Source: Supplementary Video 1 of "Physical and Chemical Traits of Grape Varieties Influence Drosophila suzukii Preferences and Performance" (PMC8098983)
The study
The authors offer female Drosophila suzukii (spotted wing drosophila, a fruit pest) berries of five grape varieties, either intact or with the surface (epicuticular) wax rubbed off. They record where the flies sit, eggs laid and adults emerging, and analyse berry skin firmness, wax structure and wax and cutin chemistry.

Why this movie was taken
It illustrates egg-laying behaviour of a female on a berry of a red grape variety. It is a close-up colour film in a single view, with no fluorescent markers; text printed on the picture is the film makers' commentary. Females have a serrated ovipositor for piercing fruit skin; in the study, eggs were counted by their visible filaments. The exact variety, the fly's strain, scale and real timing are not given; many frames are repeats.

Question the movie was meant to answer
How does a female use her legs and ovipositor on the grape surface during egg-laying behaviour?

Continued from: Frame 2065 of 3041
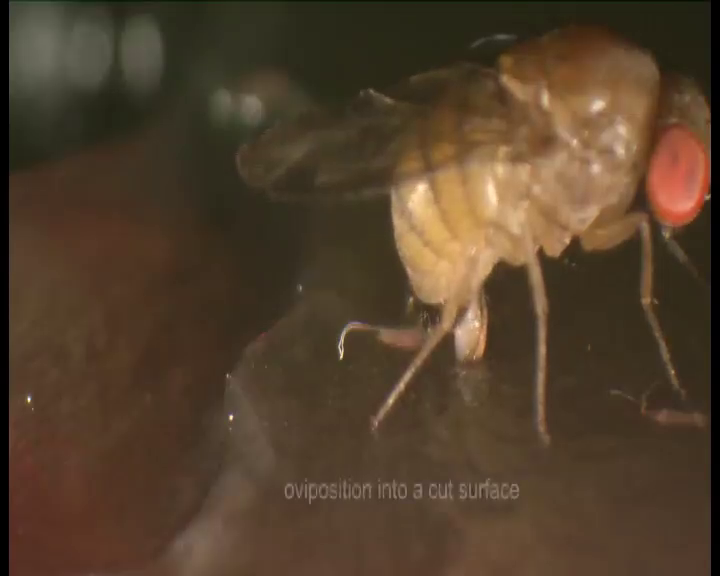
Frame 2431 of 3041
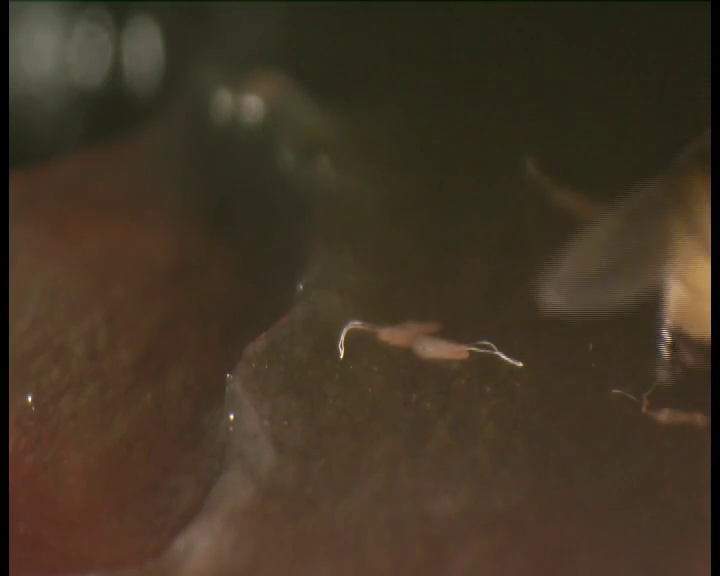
The female lays an egg in the cut flesh, giving the film's first clear view of the whole egg. While her feet hold still, the pale column between abdomen and flesh glistens, and a pinkish body slides out beneath it toward the older rod, probably squeezed down between the valves. She then holds her position for a time with the valves still at the egg's near end. As she raises them, the egg shifts and tips up slightly with them, then settles back.

Her near hind foot lifts next and comes down on or beside the older rod, and only then do the valves come off the two slender filaments. These stand up briefly before folding down along the surface as a separate pair. *Drosophila* eggs leave posterior end first, so the filaments, at the anterior end, come out last. Because the egg moves with the valves, it is probably held loosely at the wet surface or only shallowly in the tissue, unlike one anchored under skin.

The older rod is therefore almost certainly an egg too, not a plant fibre; its filaments point the opposite way. No prolonged side-to-side twisting is seen, which supports the skin as the main mechanical barrier, although playback speed is uncertain.

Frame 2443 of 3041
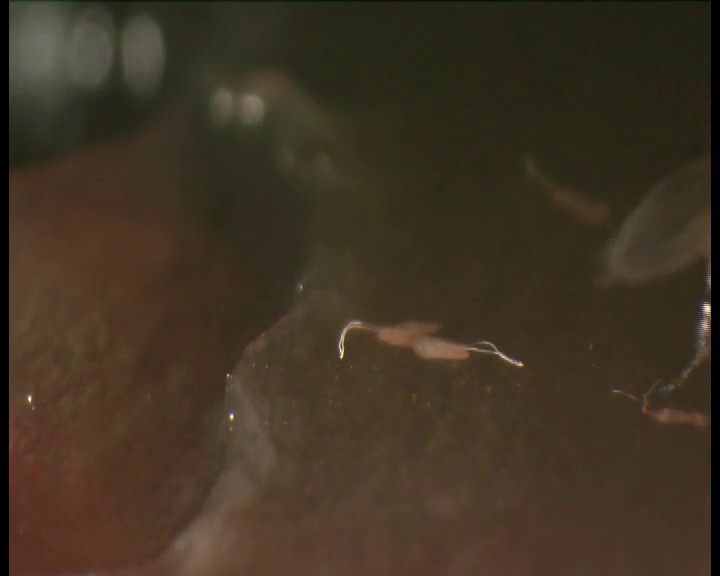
The female walks off, leaving the new egg and the older one lying side by side in the cut flesh. Her body slips out of view until only a folded wing and a trailing leg remain, while the eggs and their filaments do not shift. The filaments are therefore free of her valves, unlike the strand that stuck to her at the skin puncture.

Her trailing foot, probably a hind one, stays planted beside another rod as the leg slants out behind her, as expected at the end of a walking push. A planted foot while the body advances shows that this is a step away rather than flight.

As her wing clears, the rod further back is exposed along its length. It and the one by her foot have an egg-like body and a thin end, so they are probably eggs too, though their paired filaments are not clearly resolved. Several eggs close together would fit repeated laying where no skin must be pierced, but they may not all be hers. In choice tests females laid more in damaged than in intact grapes (PMC6955987), so a cut berry may well collect eggs.

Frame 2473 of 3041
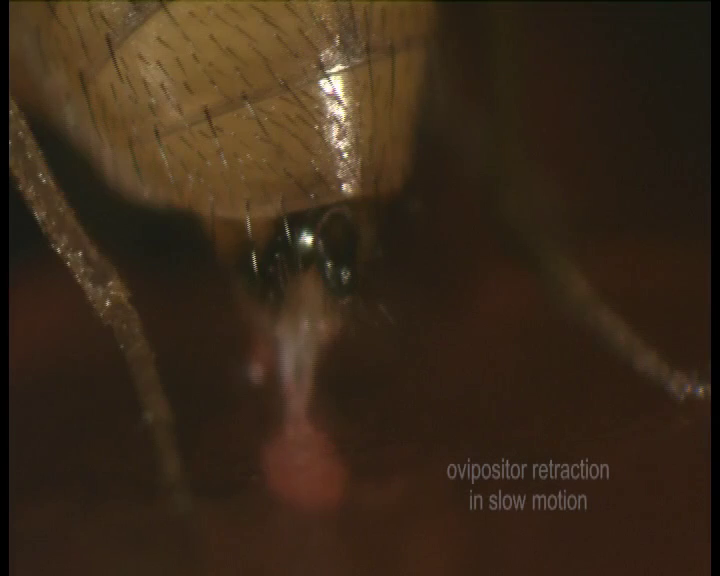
The female has walked almost out of view across the cut flesh, leaving every egg where it was, and the film then cuts to a female at an earlier stage, with her valves still down. As her foot lifts away from the rod beside it, two thin branches remain at one end of that rod. They fit paired respiratory filaments, strengthening the reading of this rod as an egg. Only her wing tip lingers at the edge of view, so she has probably paused nearby.

In the new shot, captioned "ovipositor retraction in slow motion", the abdomen is seen from behind and above with legs straddling the site, the same brace as before. A pale column runs from below the dark anal plates to a rounded red mass. It is too blurred to resolve, but two paler bands along it could be filaments already partly bared between the valves. The mass at their foot would then be the front end of an egg, stained or covered by juice, though displaced pulp could look similar. The caption implies that an egg has just been laid; no upward movement is visible yet.

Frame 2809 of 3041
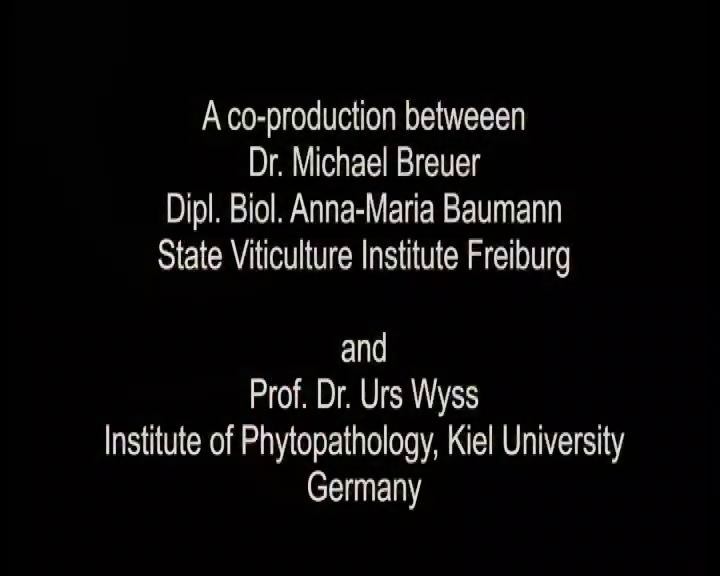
The female draws her ovipositor off an egg she has just laid, and its two respiratory filaments slide out from between the valves last. Their bases are already bare, side by side on the red mass, when the shot sharpens. The toothed valves then close up along them and, as her abdomen rises, slip upward and uncover the rest. The mass stays put, so it is probably the egg's front end, perhaps stained or covered by juice or pulp. The surrounding fruit probably grips the buried egg while the valves slip past.

Her feet hold through most of the lift, until one hind foot steps in toward the egg. Then she swings her abdomen aside, bending the filaments until their tips come free, and walks off, a leg passing close to the filaments on the way; slow motion hides the true speed.

The bent filaments spring back up and stay arched toward her exit. They are separate at the base but cling together above, probably through a film of juice, which could explain the single strand at the skin puncture. Their tips remain in air, where they can supply the embryo. The credits now end the observation.

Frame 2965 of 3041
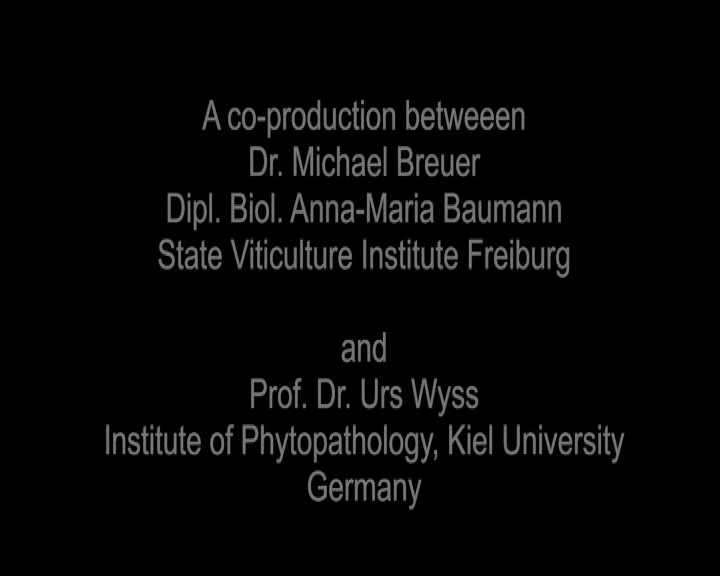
No fly, egg or fruit is in view now; only the closing credits remain, and they fade, so this stretch adds nothing about the biology and leaves the fate of the eggs unknown.

The film as a whole answers its question like this: females brace on spread legs, re-step as the load shifts, and use the ovipositor both as a saw and as the channel for the egg. On intact skin, two attempts ended without a visible puncture, and one long, twisting effort probably left an egg. In cut flesh an egg was laid without visible sawing. This fits the skin as the main obstacle, but mixed playback speeds and possibly different flies prevent a measured comparison. No wax-rubbed berry is identified, so the film cannot separate the effect of wax from that of firmness, nor show whether any egg hatched.

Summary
A female *D. suzukii* gets an egg through fruit skin by bracing on spread legs, curling her abdomen down, and using toothed valves as both saw and egg channel. Frame numbers give order only, because the film is cut, changes speed and may show several flies.

On intact grapes, females press, shift the tip and re-step (61–391). One moves her tip across the skin in steps and walks off (by 583). Another lunges aside (655), tries nearby and goes (by 811). Neither leaves a visible puncture. From 841, red debris marks probable entry. The female twists her abdomen side to side around the anchored valves, partly at 40× speed, and sinks lower; the twisting stops once real time resumes (about 1490). She then stays over the cut until the valves come out (1885–1891), drawing out a probable respiratory filament. It stays rooted when she leaves (2047–2059).

In cut flesh, an egg is laid without visible sawing (2065–2371). In slow motion, valves slide off a buried egg, its two filaments emerging last (2473–2701).

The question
Partly answered. The legs and ovipositor's outer movements are clear; the forces and cutting below the skin are hidden. The legs form a wide brace around the ovipositor, fore and aft (61–391) and sideways (607). Forelegs lift and reach while hind legs mostly hold the base, re-stepping as the load probably shifts (385, 1207–1573).

The ovipositor rests on the skin, shifts between spots, then anchors and twists at one site (841–1490), holds, and withdraws by 1891, leaving a probable filament. Egg release is visible only in cut flesh (2197–2371) and, as valves uncover filaments, in slow motion (2485–2701). Wax removal is not shown, so its effect on grip or piercing remains untested here.

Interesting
1. The female reverses her abdomen repeatedly around anchored valves (841–1490). Before the speeded-up part, a full swing takes about 50 frames; the 40× part would stand for about 12 minutes at 25 frames per second. Alternating twists may let the teeth shear tough skin with less force than straight pushing. The motion is clear; its mechanical benefit is a guess. High-speed filming on force-sensing artificial skins, with intact or blunted teeth, could test it.

2. After probable laying, the female returns her valves to the cut, and the filament appears stuck to them before springing free (1957–2047). She may be wiping off juice, checking the site or depositing a chemical mark; adults of this species do leave marks that deter laying in some choice tests (PMC7884846). Sticky juice could also threaten egg anchorage. The contact is clear, its purpose uncertain. Compare egg loss and later visits at undisturbed, swabbed and juice-coated sites.

3. Several probable eggs lie close together in cut flesh, with filaments of two pointing opposite ways (2371–2467). Wounded berries may invite clustered laying and larval competition. Two eggs are fairly certain, but only one laying was seen. Other work is divided: females laid more in damaged than intact grapes (PMC6955987), but preferred intact over wounded blueberries (PMC8151711). Track marked females on cut and intact berries, then count eggs and emerging adults.

